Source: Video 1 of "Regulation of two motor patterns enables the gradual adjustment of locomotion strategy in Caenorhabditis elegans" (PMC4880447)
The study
The authors film freely crawling worms under controlled oxygen, measure body posture and movement, and test which neurons and neuropeptides control them.

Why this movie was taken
It shows example worms from the population assays. Wild type (N2) young adults, kept without food for 1 h, crawl on food-free agar in a flow chamber about 0.7 mm high. The gas is switched abruptly from 21% to 10% O2 (balance nitrogen) at time 0; the chamber equilibrates within about 12 s. Transmitted red light, no fluorescent marker; worms appear dark on grey. Layout: 3 x 3 grid of cropped views, each with one worm near the centre; parts of other worms may enter a view. That each view follows the same worm throughout is likely but not stated. Labels on top: O2 level, strain, time relative to the switch. The label and outer border are black at 21% and red at 10%. The clock runs from -50 to 100 s; recorded at 10 fps, stated playback 2x (20 fps). Many file frames are repeats. No scale bar.

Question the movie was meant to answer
Does the worms' movement or body posture differ before and after the oxygen change, and if so how and when?

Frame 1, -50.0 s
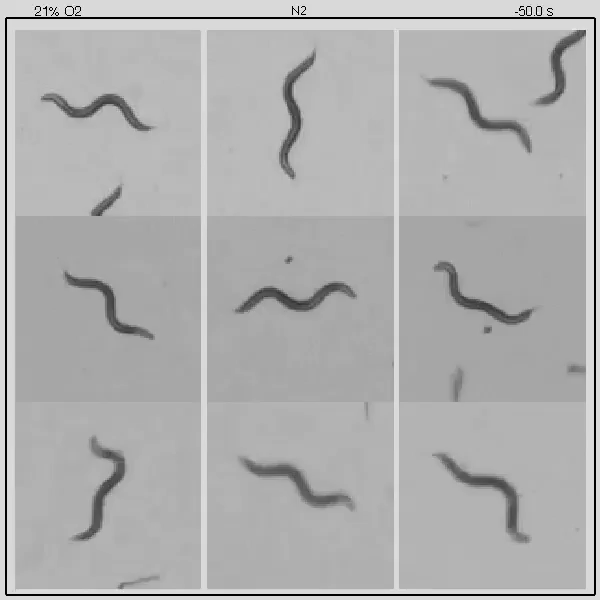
Each worm crawls by passing a bending wave along its body. Known circuitry explains how: cholinergic motor neurons contract body-wall muscle on one side while GABAergic neurons relax the opposite side. B-type motor neurons serve forward crawling and A-type serve reversals, and interneurons choose between them and set speed and bend depth. The muscles work against the pressurised body and cuticle, and the agar resists sideways slip, so the travelling wave becomes thrust.

Oxygen reaches this circuit through sensory neurons: in other work, high oxygen activates URX, AQR and PQR, while a fall inhibits them and activates BAG, through soluble guanylate cyclases (PMC5334569). The drop to 10%, close to the range worms prefer, will test whether this input resets gait, not just speed or direction. In other work the intense local search after food removal is assayed in the first 5 min and dispersal by 30-35 min (PMC8626090), so after an hour these animals are probably dispersing.

At 21% oxygen, all nine central worms hold open, roughly S-shaped postures, with alternating bends spread along the trunk and no tight coil or sharp turn. This is the posture of ordinary crawling, and the animals differ mainly in wave phase and heading. Bends at the very tips are modest to moderate. One frame cannot establish speed, direction or whether any worm has paused; this is the postural baseline.

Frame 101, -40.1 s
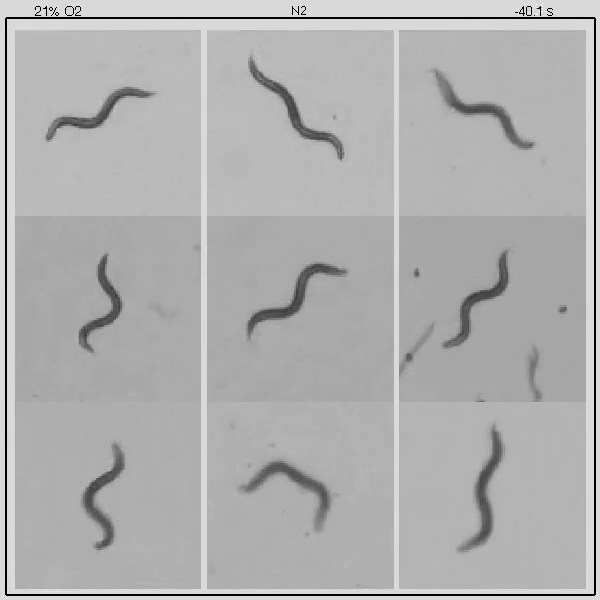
Still at 21% oxygen, the worms are crawling rather than paused: their bends travel steadily from one end to the other, and in the middle worm, specks on the agar pass backward as it advances. The paler end leads in sustained runs and can be taken as the head. Most worms curve gently or keep roughly their heading, as expected when small biases in head bending steer a continuing body wave.

One worm (middle row, right) instead backs up and turns sharply. Its body wave runs the other way from about -46.4 to -45.2 s, carrying it back about a quarter of a body length. Its head then curls to one side near -45 s, the trunk follows into an open hairpin by -43.4 s, and by -41.6 s it has resumed an S-shape on a new heading. The head never meets the tail, so this is a deep turn rather than a closed omega turn. In other work, AVA and A-type neurons drive such backing, and SMD and RIV neurons promote the deep bends that follow. The bottom-left worm also backs up, at about -40.7 s, as this interval ends.

Reversals and deep bends therefore occur before the switch, so isolated ones later cannot be credited to oxygen; a sustained change across worms would be more telling.

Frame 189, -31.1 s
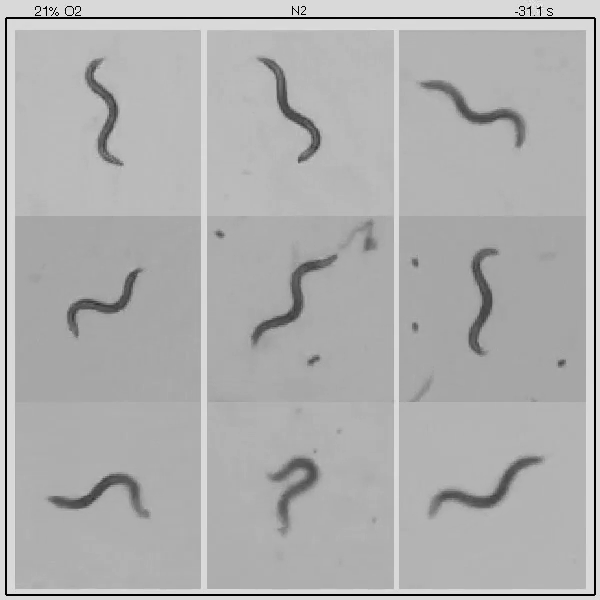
Still at 21% oxygen, the worms alternate sustained runs with reversals that feed large reorientations. The middle worm keeps running, with agar marks sliding steadily back past it. The middle-right worm turns again, only about 10 s after its first turn: its body wave runs backward from about -38.6 to -36.5 s, so it backs up by roughly 0.4 of its length. Its head hooks round by -35.6 s, the body forms a U at -34.1 s, and the bend then passes to the tail as the worm leaves almost opposite to its old heading.

The same order appears in others. The top-left worm backs up from -35.6 to -34.1 s and then swings its head through a deep bend onto a new path, and the bottom-left worm reverses from -40.7 to -38.9 s before bending deeply. The bottom-middle worm backs up twice (-39.8 to -37.1 s and -34.7 to -33.2 s), and by -32 s its head tucks against the trunk.

In other work, AVA and A-type neurons drive reversals, and head and neck motor neurons then shape the turn. Such turns are brief interruptions of long runs, as expected of dispersing worms, but they set the baseline against which oxygen effects must be judged.

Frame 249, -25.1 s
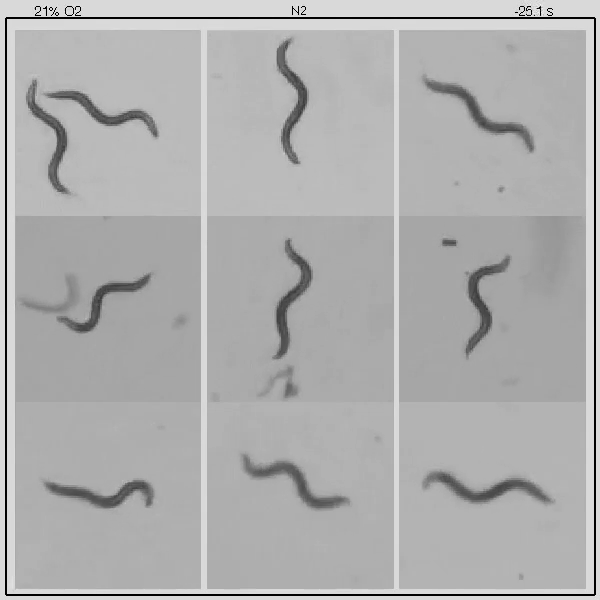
Still at 21% oxygen, the bottom-middle worm completes a fully closed turn after its pair of reversals. Its already deep bend tightens into a ring by -30.2 s, with the two ends meeting or overlapping. The ring holds at -29.3 s, opens at one side by -28.1 s and has unrolled into an S by -27.2 s. This fits an omega turn, which in other work uses strong ventral contraction, helped by SMD and RIV, before the travelling wave takes over again. The paler end that tucked in leads the way out, and the worm then crawls almost opposite to its heading before the reversals, so the sequence turns it by nearly half a circle.

The middle worm meanwhile passes a stationary mark from ahead of it to behind, covering slightly over one body length in 6 s. The top-left worm instead swings its body axis round over several seconds without coiling, probably by biased bending during crawling. Neither oxygen nor contact with the second worm entering that view explains this swing, since it began before that worm appeared. At the end of the interval the top-middle worm's wave flips and it begins to back up.

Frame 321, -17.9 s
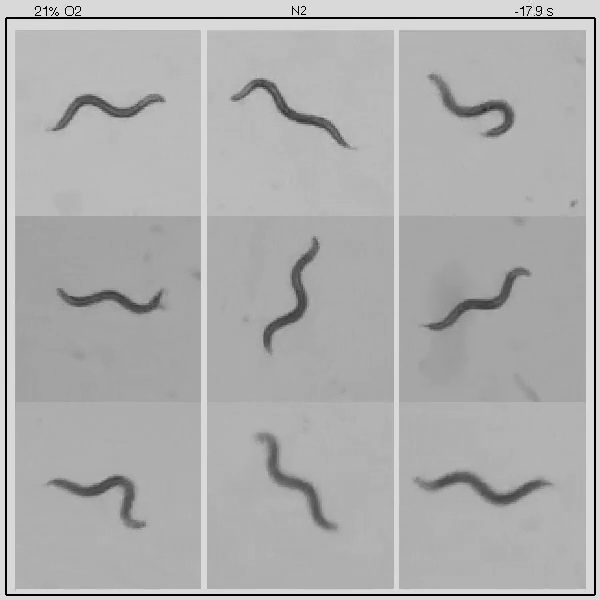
Still at 21% oxygen, the motor circuit keeps switching from runs to reversals and steep turns, now in worms that had been crawling smoothly. The top-middle worm backs up at about 0.4 body lengths per second until -23.0 s. Only then does its head hook, at about -22.5 s, forming a narrow hairpin at -21.5 s, and by -19.1 s an S-shaped wave carries the worm away on a strongly altered heading. The top-right worm does the same: it reverses from about -23.3 to -20.0 s, closes a loop at -19.1 s, and opens into a hook by -17.9 s, which makes this a classic reversal and omega turn. As the backward wave stops, head and neck contraction sets the new path, and the trunk follows as the bend passes rearward.

The middle-left worm covers roughly one body length in 4 s, then its wave flips too, and it is backing up from about -18.5 s. The middle-right worm, previously the most frequent turner, runs without another steep turn and slows near the end.

Three reversals in 8 s with oxygen unchanged probably reflect fluctuating command circuits, with AVA-driven backing recruiting the turn in other work.

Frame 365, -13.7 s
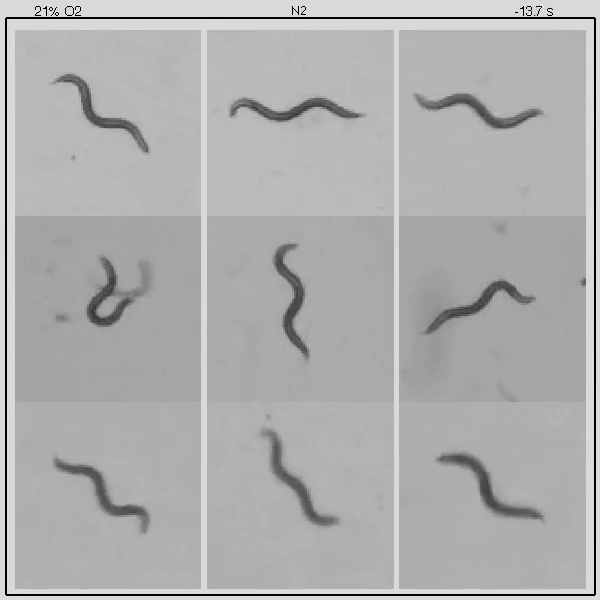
Still at 21% oxygen, the middle-left worm breaks off its travel and folds into a deep turn. Until about -15.2 s it moves toward and alongside a fixed, out-of-focus mark. Its trailing end then tucks inward, forming a narrow loop by -14.3 s. By -13.7 s this end extends out of the U while the formerly leading end draws back from the mark. The tucking end is therefore probably the head, and the preceding travel a reversal of about 2 s or more. This fits the reversal-then-omega sequence that, in other work, passes from AVA-driven backing to SMD- and RIV-assisted bending, although head identity is inferred.

The top-left worm reorients without backing up: its head hooks almost at right angles at -15.2 s, and the trunk follows onto an oblique path while an agar speck slides back past it. The top-right worm has unrolled into an S by -17.3 s and resumes ordinary undulation. Turning before the switch thus uses at least two routes.

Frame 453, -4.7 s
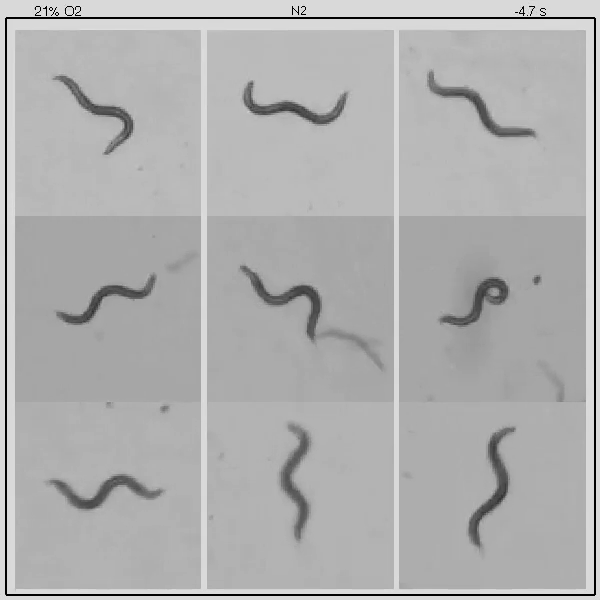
Still at 21% oxygen, the worms keep alternating runs with steep turns, and two animals carry reversal-triggered turns up to the edge of the switch. The middle-right worm, after a quieter spell, reverses from about -9.5 to -5.9 s, then rolls its head into a tight ring between -5.9 and -4.7 s while the rest stays S-shaped. This is an omega turn in its usual place, at the end of a long reversal. The top-left worm also backs up briefly, from about -7.1 to -5.9 s, before its head hooks sharply at -4.7 s. If these bends relax after time 0, that will be normal turn recovery, not necessarily an oxygen effect.

The middle-left worm unfolds by -10.7 s and crawls away, end that tucked first, while its U-bend passes to the other end. This supports calling the tucking end the head. The middle worm turns without backing up: it advances past a pale mark, then its head swings aside and the trunk follows through a deep bend. Probably the head motor circuit redirects forward crawling without engaging the reversal circuit.

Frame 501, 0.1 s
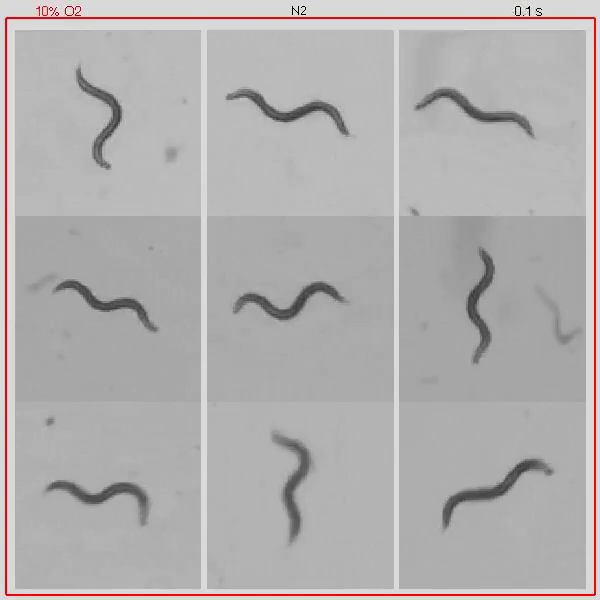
The switch to 10% oxygen has only just begun, so this interval completes the 21% baseline: gas takes about 12 s to equilibrate, and no posture seen here can fairly be called a response. All nine worms enter the change uncoiled, carrying ordinary travelling bends.

The middle-right worm finishes its omega-like turn before the switch. Its coiled end crosses the trunk around -4.1 s, both ends lie side by side at -3.2 s, and the loop shrinks to a hook at the opposite end by -2.3 s, giving an S by -1.7 s. That bend transfer suggests the coiled end was the head, leading the tail round as the body wave regained control. The top-left worm also straightens from its hook and moves on, an agar mark sliding back past it.

The middle-left and bottom-left worms each travel about one body length past marks in 5 s, a useful reference pace. The bottom-right worm veers gradually without coiling.

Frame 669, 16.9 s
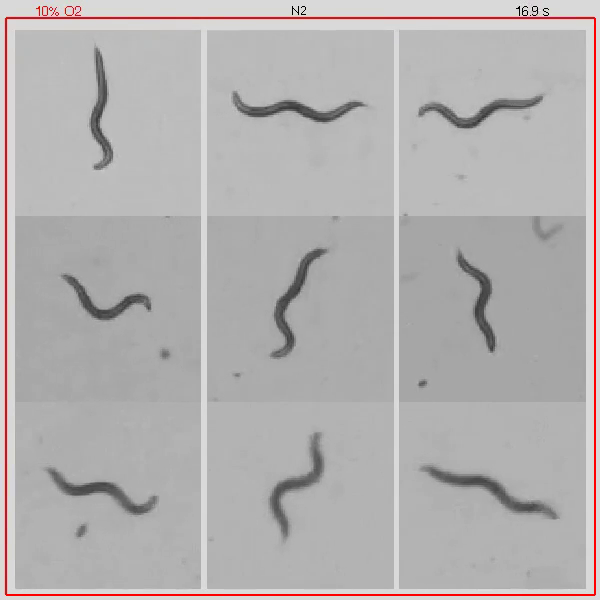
All nine worms slow almost together within seconds of the switch, which points to a shared command rather than to individual pauses. Their body waves keep running at about 0.28 body lengths per second until about 2 s, fall to half that or less in every worm between about 3 and 5 s, and then average under 0.1. In the top-middle, middle-left and bottom-middle worms the trunk bends all but freeze for some seconds.

The heads do not stop with the trunks. They keep swinging at roughly 60-80% of their earlier rate, while mid-body bending falls to little over a third, so small head bends play over a nearly still body. Head bending is thus partly uncoupled from the full-body wave. A trunk that remains deeply bent, as in the bottom-middle worm, carries a stalled wave rather than an active turn. Probably forward drive to the body motor neurons falls while head motor neurons stay active. The middle-left and bottom-middle worms also slip backward briefly, so the worms are not paralysed.

Slowing begins before the gas should fully equilibrate, so the circuit probably reacts to falling oxygen, which in other work inhibits URX, AQR and PQR and activates BAG (PMC5334569); a gas-flow disturbance is not excluded.

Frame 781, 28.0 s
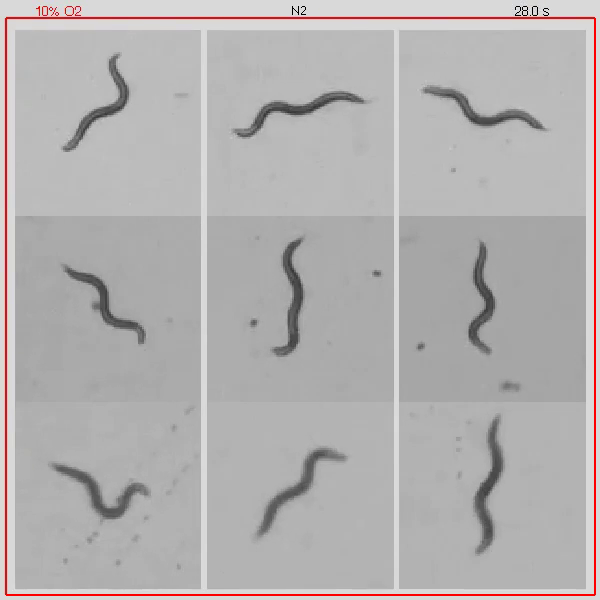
After equilibration at 10% oxygen, the worms keep a slow body wave beneath a livelier head, which suggests that the circuit has lowered drive to the trunk without switching off its wave generator. Body waves now average about 0.12 body lengths per second, under half the pace before the switch. Mid-body bending runs at about half its earlier rate, but head bending at about four-fifths, so the partial uncoupling of head from trunk persists.

It is only partial: the top-left worm's head bend becomes a deep trunk bend by 24.4 s and travels rearward, so some head bends are still taken up by the wave. The middle worm needs roughly 8 s per length. The middle-left worm makes little net progress until 22.3 s because it shuttles between forward crawling and reversals of about 1 s, and the top-middle, bottom-middle and middle-right worms also back up briefly.

Worms still steer. The bottom-right worm's head hooks at 18.7 s and its trunk follows onto a new heading, with no reversal or coil. No central worm coils, though 11 s is too short to call turning suppressed. Persistence beyond equilibration favours tonic oxygen signalling, possibly peptidergic, over a gas-flow disturbance.

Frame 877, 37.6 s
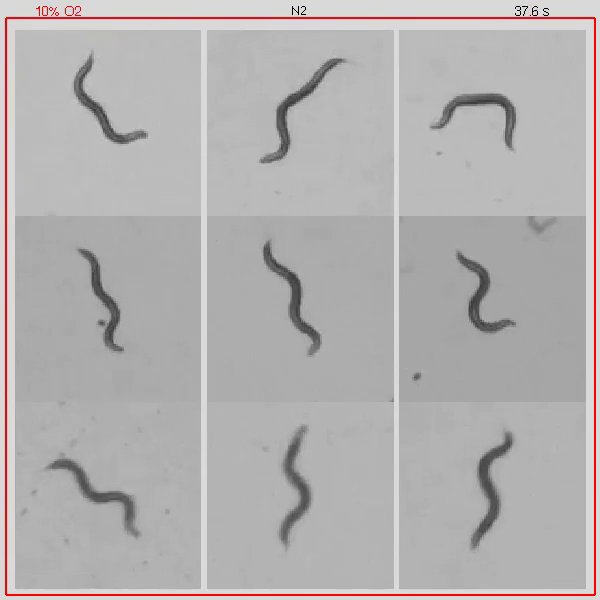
At 10% oxygen, low drive takes two forms: some worms travel slowly, while others shuttle back and forth almost in place. The middle and middle-left worms advance continuously past agar specks, at roughly 7-9 s per body length. The middle-right worm reverses for about 1 s at a time, near 29 s and 36 s, between slow forward creeps, so it nets only a small fraction of a length. The top-right worm also stays in place by cancelling itself out: it backs up from 31.0 to 32.2 s and again from 34.6 to 36.4 s. Its head then bends aside into an angular arch, and the worm is crawling forward by 37.6 s.

The wave generator still runs in both directions, then, but command seems to flip between forward and backward before either produces a run. Most of these reversals last 1-2 s, shorter than the 3 s or more of several before the switch. Heads still bend more than trunks, as expected if steering outlasts weakened propulsion.

The top-left worm backs up until about 29.5 s, then moves forward on a new heading without coiling. No central worm has closed an omega-like turn since the switch, unlike the baseline, but such events are few.

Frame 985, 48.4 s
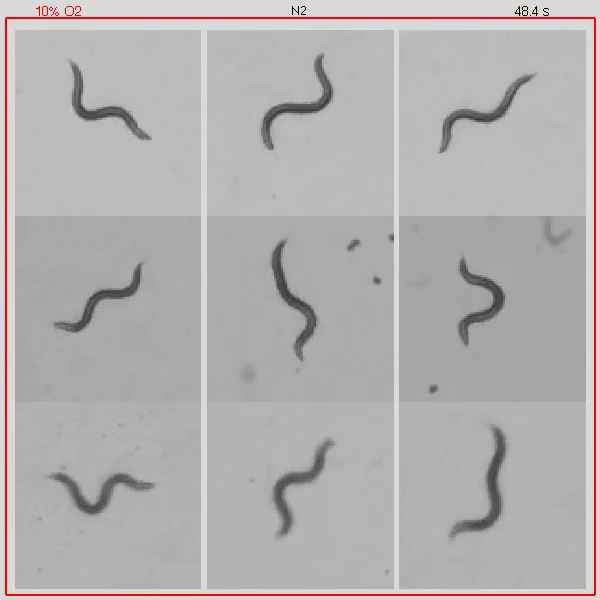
At 10% oxygen, the worms' low-drive state is reversible within individuals. The top-right worm leaves its angular arch by 39.4 s and then carries smooth, shifting S-bends, at first slowly and then faster. Its wave generator and proprioceptive coupling are therefore intact.

Fast backing is also intact. The middle-right worm creeps forward until about 42.7 s, then backs up by nearly half a body length in about 2 s, and its head bends into an open hook by 46.6 s, a reversal followed by a deep turn. The top-middle worm goes further: from 45.7 s its wave flips and it reverses at about 0.35 body lengths per second, as fast as before the switch, and is still backing up at 48.4 s. Lower oxygen has thus reduced forward drive much more than backward drive, even without a closed coil. Reversal command and A-type output probably escape the slowing.

The middle worm travels at about 8-9 s per length and the middle-left slightly slower before veering smoothly, both still below the baseline pace. Sustained slowing with steering and reversal preserved suggests modulation of forward drive, perhaps through tonic oxygen-sensory or peptide signals, rather than motor failure.

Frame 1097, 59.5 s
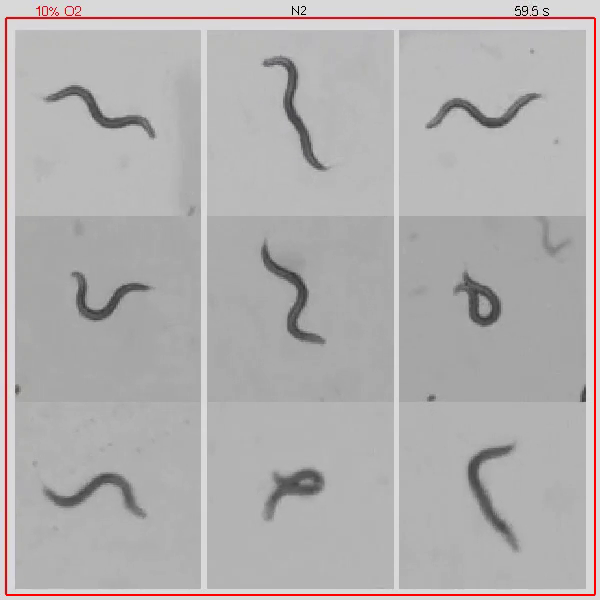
At 10% oxygen, the turning circuit remains able to drive full-depth contractions, and closed turns now appear for the first time since the switch. The bottom-middle worm, crawling slowly forward, hooks its head by 55.3 s and closes a loop by about 56.2 s without backing up first; its head crosses the trunk and it is still looped at 59.5 s. The middle-right worm reverses from 51.1 to 52.3 s, curls its head into a ring at about 53.5 s, loosens to a hook, slips back again near 56.5 s and coils once more by 57.4 s. It therefore restarts the reversal-and-turn sequence instead of running off, perhaps because weak forward drive fails to carry the first turn through.

Two others turn after reversals without coiling. The top-middle worm stops backing at 49.0 s, and its head hooks at 50.2 s and swings round onto a new heading. The bottom-right worm reverses from 52.0 to 54.4 s and then bends deeply.

Forward drive still varies. The middle worm advances steadily past agar marks at about 7-8 s per body length, whereas the middle-left worm stalls after 55.9 s, in part because it backs up from 57.1 to 58.3 s. Slowing thus coexists with fully active reversal and turning circuits.

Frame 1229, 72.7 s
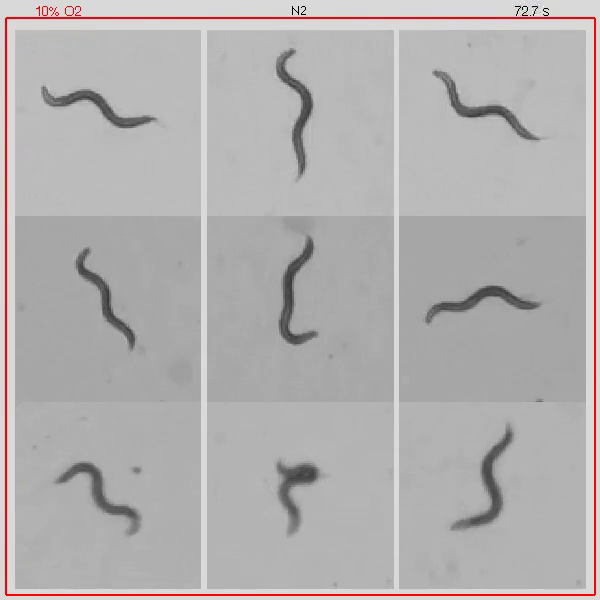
At 10% oxygen, the omega circuit still completes effective turns, but exits vary widely. The top-left worm advances toward a faint agar mark, hooks its head at 61.9 s, closes a loop at about 62.5 s, and unrolls by 65 s as the mark recedes. It thus reverses heading by almost half a circle without evident backing, then runs at about 0.26 body lengths per second, near its own baseline.

The middle-right worm uncoils by 61 s and creeps away head first. The bottom-middle worm instead stays looped throughout, by 72.7 s for about 16 s, while its free end keeps swinging. Muscle remains active, so sustained one-sided contraction or a failed switch to forward propagation is likelier than paralysis; a mechanical snag is possible.

Recovery of speed is uneven. All three worms of the top row now crawl at or near their earlier wave speed. The previously steady middle worm instead shifts only about a third of a length, because it reverses near 60 s and 66 s, each time rebending deeply, and starts to back up again at the end. The others stay slow. Low oxygen probably biases worms toward slow states rather than locking them there.

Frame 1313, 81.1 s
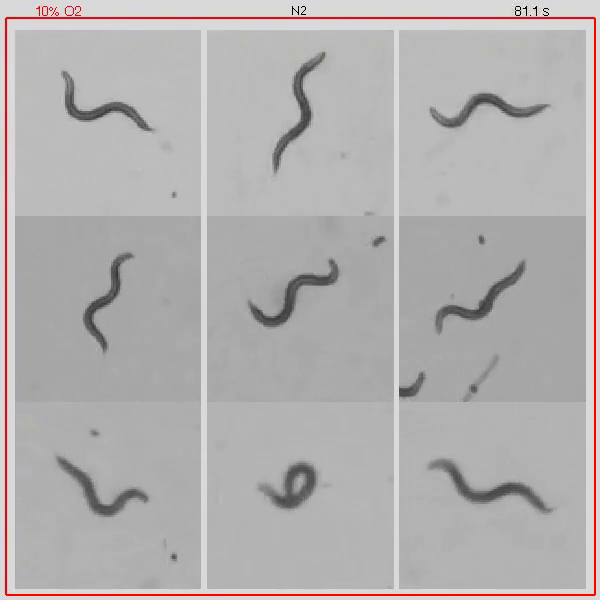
At 10% oxygen, the reversal-then-turn sequence still resets heading quickly, so slow states do not reflect a general failure to bend or unroll. The bottom-right worm backs up from 72.7 to 75.4 s, its head hooks in, a loop closes at about 76.3 s, and it carries an open S by 79.9 s. The middle worm reverses tail first over a pale mark from about 73.3 to 76.9 s, then its head curls at 78.4 s and leads away through a deep U. Both reversals reach about 0.2-0.3 body lengths per second, comparable with those before the switch.

The bottom-middle worm remains looped, now for about 25 s, but its compact knot becomes an open ring by 81.1 s, so muscle is still reshaping it; a snag remains possible.

Forward drive still differs. The three top-row worms carry body waves near their own baseline speed, while the bottom-left shifts under half a length in 8 s. The middle-left trunk nearly straightens behind a hooked head at 78.4 s, then regains S-bends by 81.1 s: head bending again continues while the trunk wave lapses briefly.

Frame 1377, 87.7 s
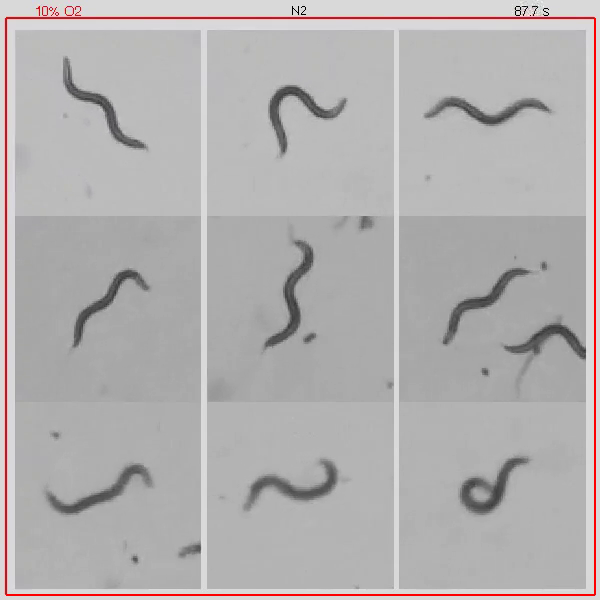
At 10% oxygen, even a long-held bend eventually gives way to a propagating wave. The bottom-middle worm stays looped until about 85.3 s and carries an S with one hooked end by 87.7 s, head leading out. About 29 s of looping thus ends without apparent outside disturbance. That makes a lapse in switching out of the turn somewhat more likely than a snag, which could still have slipped.

Turning also recurs quickly. The bottom-right worm, uncoiled by 79.9 s, reverses from about 83.8 to 86.8 s, and its head then curls into a new loop by 87.4 s. Such reversal-triggered bouts resemble baseline. The top-middle worm hooks its head and veers while still running forward, without coiling.

Speed has clearly split. The three top-row worms crawl with waves of about 0.24-0.32 body lengths per second, close to their own baseline. The middle worm passes a mark at roughly 7-8 s per length, the middle-right is slower, and the bottom-left moves only about a third of a length. The slow state persists unevenly, probably through altered command-circuit drive rather than impaired muscle.

